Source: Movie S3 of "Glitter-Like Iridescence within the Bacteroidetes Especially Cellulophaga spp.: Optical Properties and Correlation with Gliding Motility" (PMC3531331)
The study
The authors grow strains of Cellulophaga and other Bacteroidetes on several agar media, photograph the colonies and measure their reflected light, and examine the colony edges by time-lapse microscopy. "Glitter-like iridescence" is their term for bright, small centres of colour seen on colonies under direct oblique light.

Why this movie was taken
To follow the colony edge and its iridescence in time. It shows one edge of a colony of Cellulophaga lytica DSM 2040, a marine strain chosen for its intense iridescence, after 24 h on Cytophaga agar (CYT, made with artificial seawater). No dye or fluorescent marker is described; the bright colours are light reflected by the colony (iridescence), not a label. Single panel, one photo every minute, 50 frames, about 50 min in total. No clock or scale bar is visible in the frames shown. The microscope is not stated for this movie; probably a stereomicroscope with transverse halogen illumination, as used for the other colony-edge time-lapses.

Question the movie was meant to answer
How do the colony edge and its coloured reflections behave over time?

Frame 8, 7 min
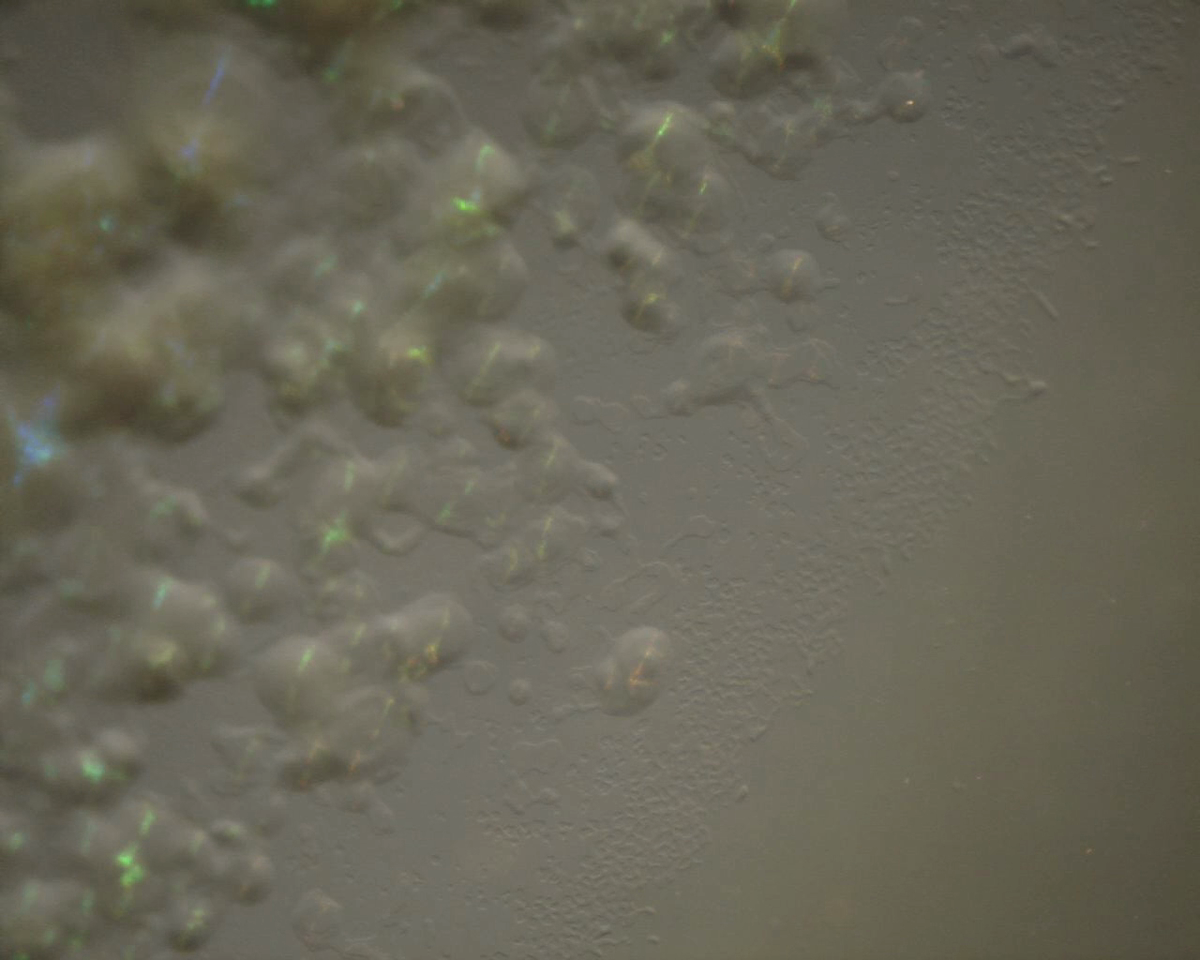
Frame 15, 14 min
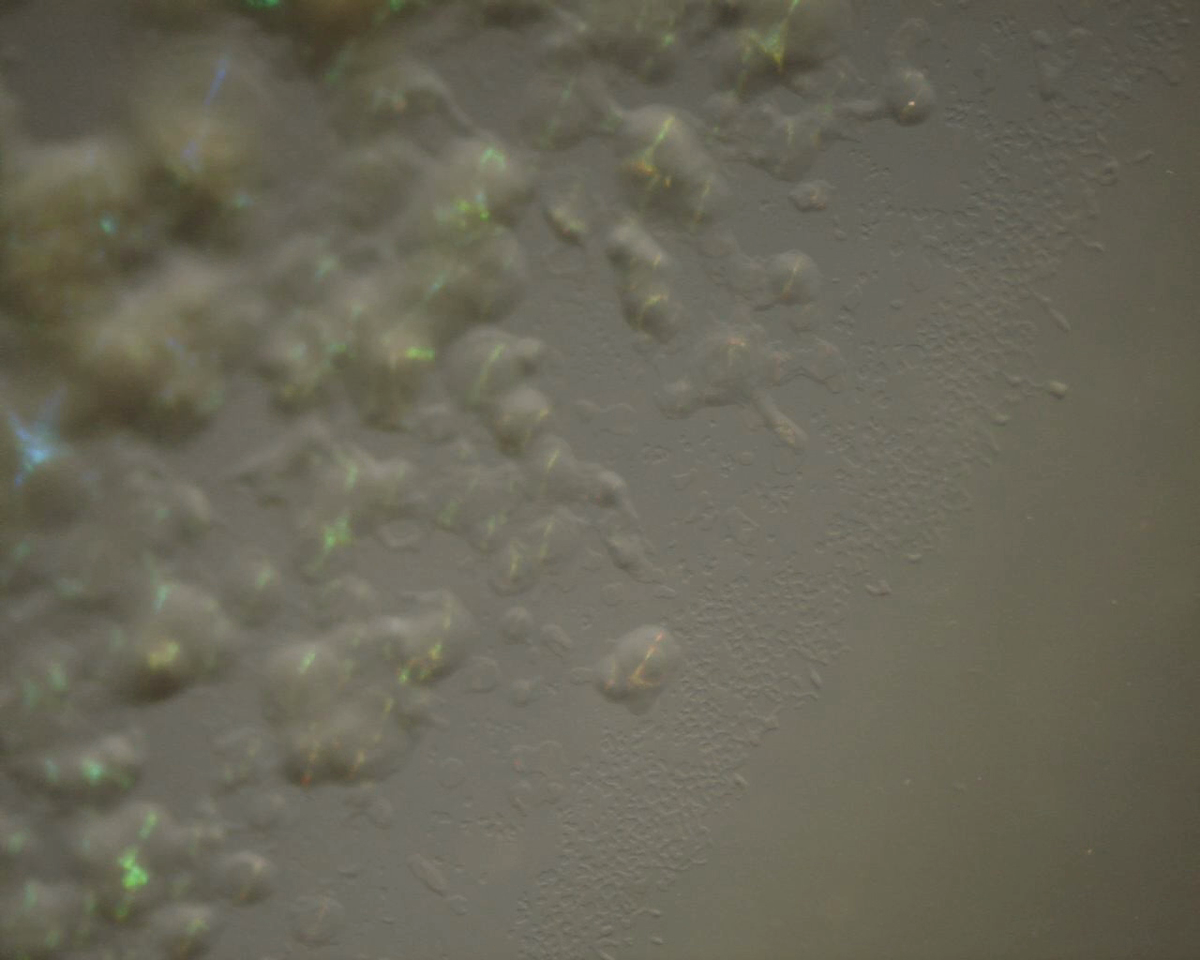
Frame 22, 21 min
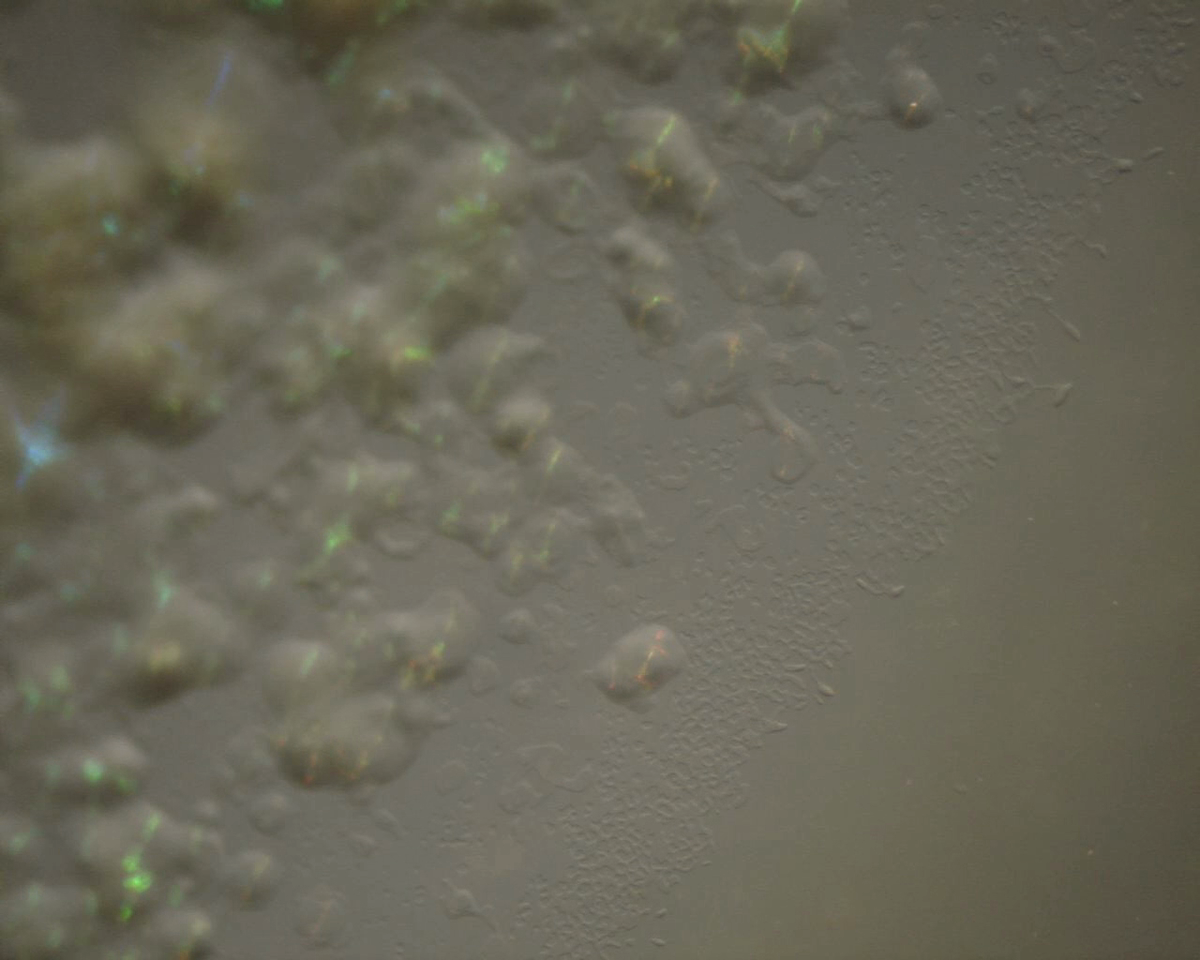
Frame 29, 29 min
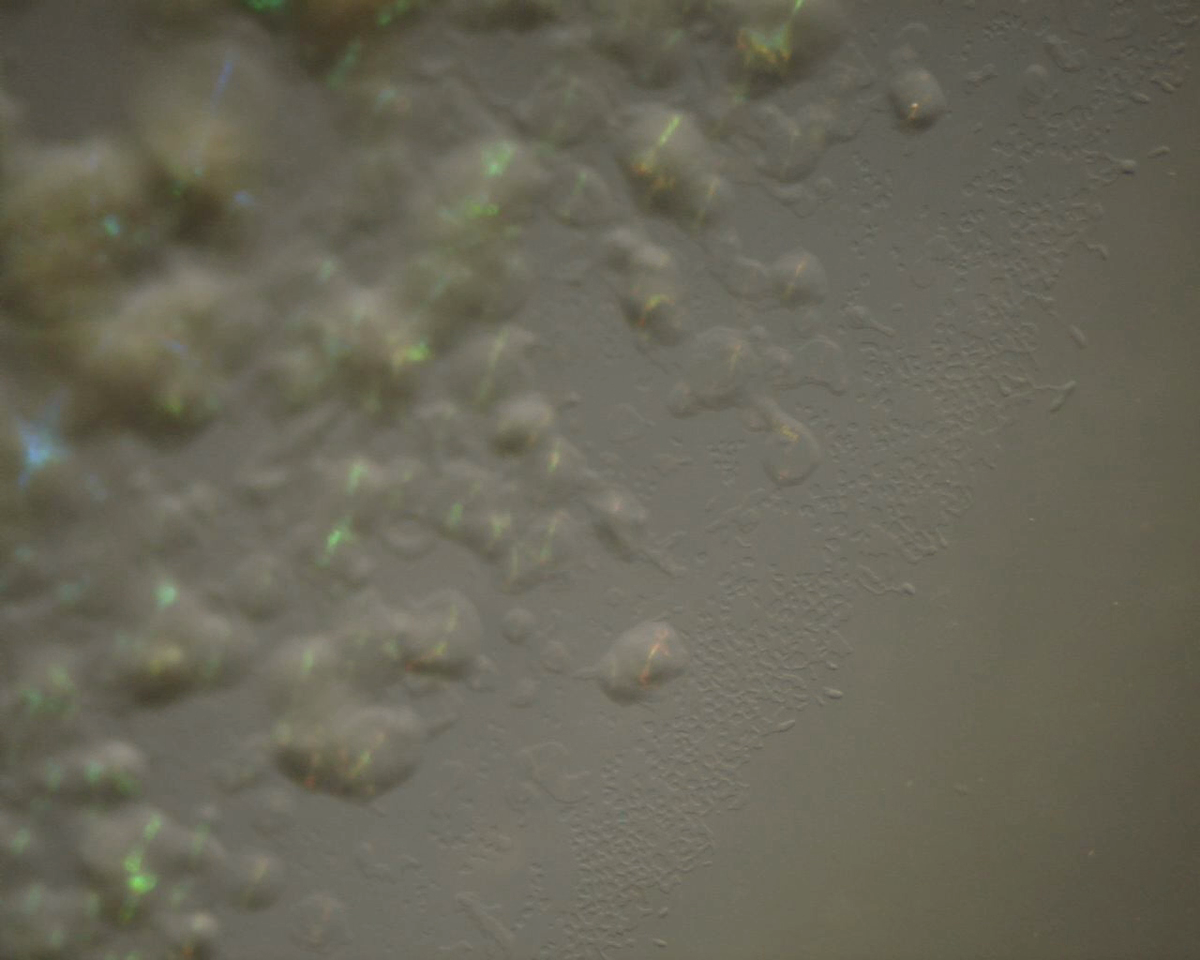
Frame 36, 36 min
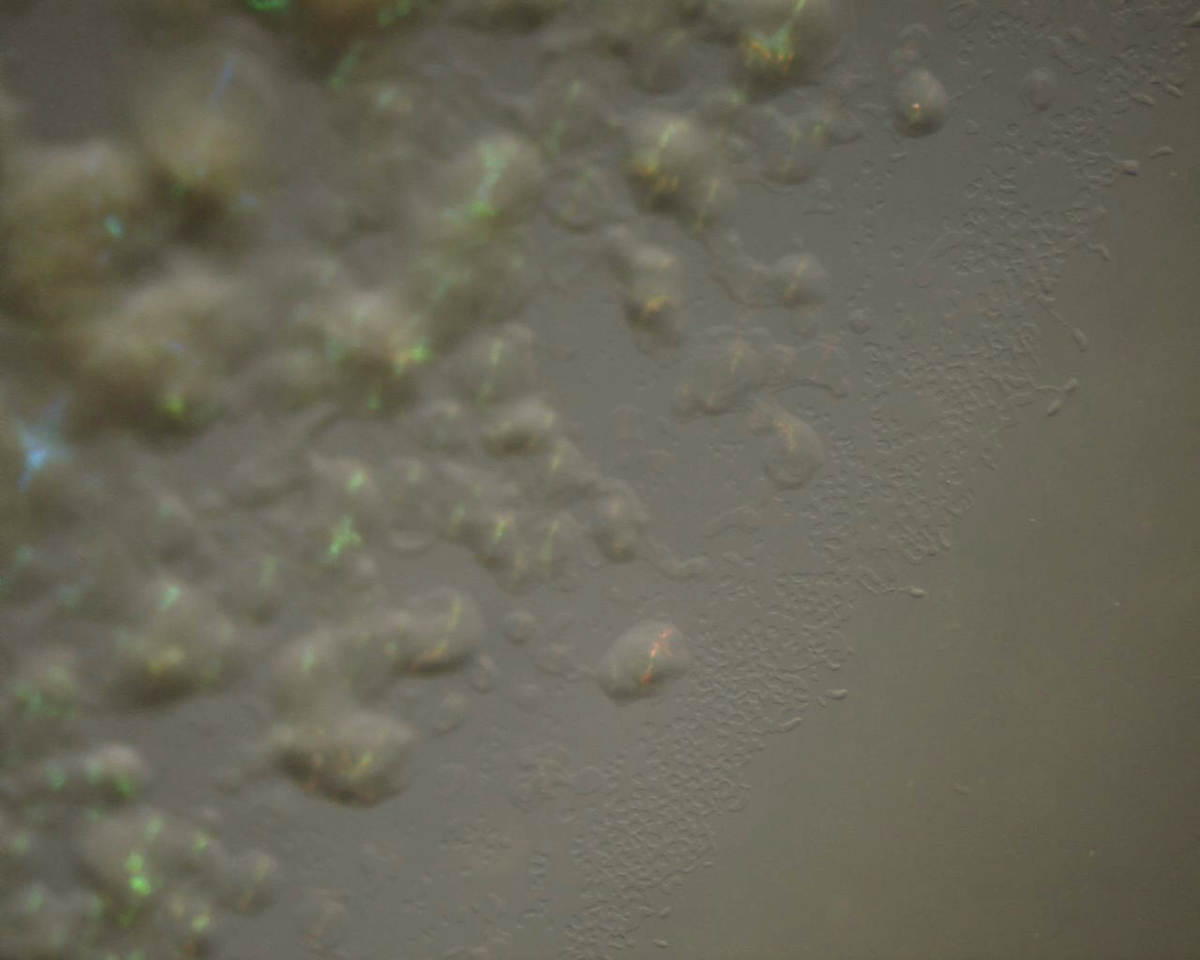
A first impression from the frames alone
The colony may found satellite mounds through a repeated stalk-to-bead sequence. Frames: a stalked knob becomes a compact bead with a small long-wavelength point between about 7 and 16 min, its stalk fades, and the bead then stays almost in place. The branched aggregate runs a similar course later: finger (14 min), flat lobe (21 min), bulb on a thinning neck (29-36 min), raised dome (43-50 min). Inference: gliding cells may flow along a temporary bridge, collect at its tip and seed a new ordered mound ahead of the old ones. The background does not describe such a module. A capillary bead-and-neck instability in a wet cell film could give the same shapes.

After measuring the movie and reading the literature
Bacterial mounds arise by several routes
At the edge of a shimmering colony of gliding bacteria, one ridge ran into a thin patch and became a new coloured mound and one stalked bead grew and lost its stalk, but other mounds formed without a stalk, so a repeated stalk-to-bead programme is not shown.

Cellulophaga lytica spreads by gliding, and its colony edge is a landscape of mounds, ridges and small wandering rafts. The first reader proposed that new mounds are founded by a repeated sequence: a stalk forms, its tip swells into a bead, and the stalk fades. I followed eight sites in the one movie that can show this. The full sequence was seen at none of them.

The decisive tests are missing. Single cells are not resolved, so flow through a stalk cannot be measured, and neither agar wetness nor gliding was varied in a comparable movie. The two other movies are at cell scale.

Parts of the story are real. At the branched aggregate a thin strand is present in the first frame. A thick ridge then advances towards a faint lobe whose rim is already visible, and spreads into it at frames 15-20. Surface relief stays at background to frame 12 and reaches 7.0 at frame 50, against a maximum of 3.6 in empty discs. The new dome is still joined to its parent at the end. At the second site, bead, stalk and coloured point are all there in the first frame, so their origin was not filmed. The stalk is strongest at about frame 12 and gone by frames 24-29. The bead grows faster while the stalk is strong (correlation 0.88, one site).

The same measurement speaks against a rule. Two mounds without a bridge grew, and one of them slowed with no stalk to lose. The bridged dome at the first site also slowed, and another dome kept its chain without clear growth. A raft thickened and then vanished. So at this edge a bridge is not required for growth, and the slowing of the bead may be simple saturation.

The best account is that mounds form by several routes as rafts and ridges pile up, merge and round off. That gliding drives this is an inference, supported by motile rafts in Movie S2 and by one gliding-impaired mutant with a smooth edge. Capillary rounding may contribute and is not excluded.

The source paper already shows the first site in Figure 5B and describes it as formation of a glitter centre, likely by layer superposition. Gliding relatives build moving, merging microcolonies and scattered satellite microcolonies. What is left as new is small: a lobe that precedes its mound at one site, and growth that tracks a stalk at another.

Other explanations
1. A repeated stalk-to-bead founding module (the reader's idea), about 5%. For: bridge plus growing end bead at A and B. Against: complete sequence at 0 of 8; B already a bead at frame 1; A joined at frame 50; D and E need no bridge; G fails; H keeps its chain.

2. Capillary bead-and-neck breakup of a wet cell film as main cause, about 20%. For: rounded domes, persistent necks, drained stalk at B; capillarity works with gliding around prey colonies in a related bacterium. Against: directed ridge advance, wandering and vanishing rafts, smooth edge of the gliding-impaired mutant. Not excluded; may act together with gliding.

3. Growth in place by division, under 5%. A rises from background to more than twice it in about 18 min, after a ridge arrives. Doubling time was not measured.

4. Artefact of focus, drift or compression, under 3% for the main events. Drift is small and Figure 5B shows the same shapes. Early frames look compression-smoothed, so faint rims before about frame 7 cannot be judged. One empty disc drifts by 1.4.

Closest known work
Nearest: PMC3531331 (source, passages opened). Same movie; site A is its Figure 5B. Left as new: only bead B's stalk loss and slowing, the lobe before the ridge at A, and the list of varied fates.

PMC8481357 (passages opened): Flavobacterium johnsoniae microcolonies form, move, merge and disperse with gliding machinery. Same: motile mounds in a gliding relative, by merging. Differs: under-oil microdrops on glass, no agar edge or colour.

PMC11773418 (passages opened): Capnocytophaga ochracea swarms leave scattered microcolonies disconnected from the mother colony. Differs: hours, mm-cm distances, no neck-to-bead step in the passages read.

PMC4730217 (passages opened): ordered cell groups cause C. lytica iridescence; explains colour, not mound formation.

PMC7784876 (passages opened): Flavobacterium IR1, capillarity plus gliding around prey colonies.

PMC12376047 (passages opened): gliding C. lytica carries another bacterium; no satellite mounds in the passages read.

PMC11754464, PMC12368150 (search results only): layers, droplets and streams in Myxococcus.

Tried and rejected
Bridge-fed growth as a general rule: rejected after the comparison of bridged and unbridged sites. Threshold segmentation of dome area failed at A and C. An automatic ridge-front track was unstable, as was the outward 'right' rim track. Pixel size was not calibrated because proportions seem to differ between movie and Figure 5. Neck flow was not measured. PMC5879114 gave no match for raft or mound terms; a dewetting search returned materials papers.

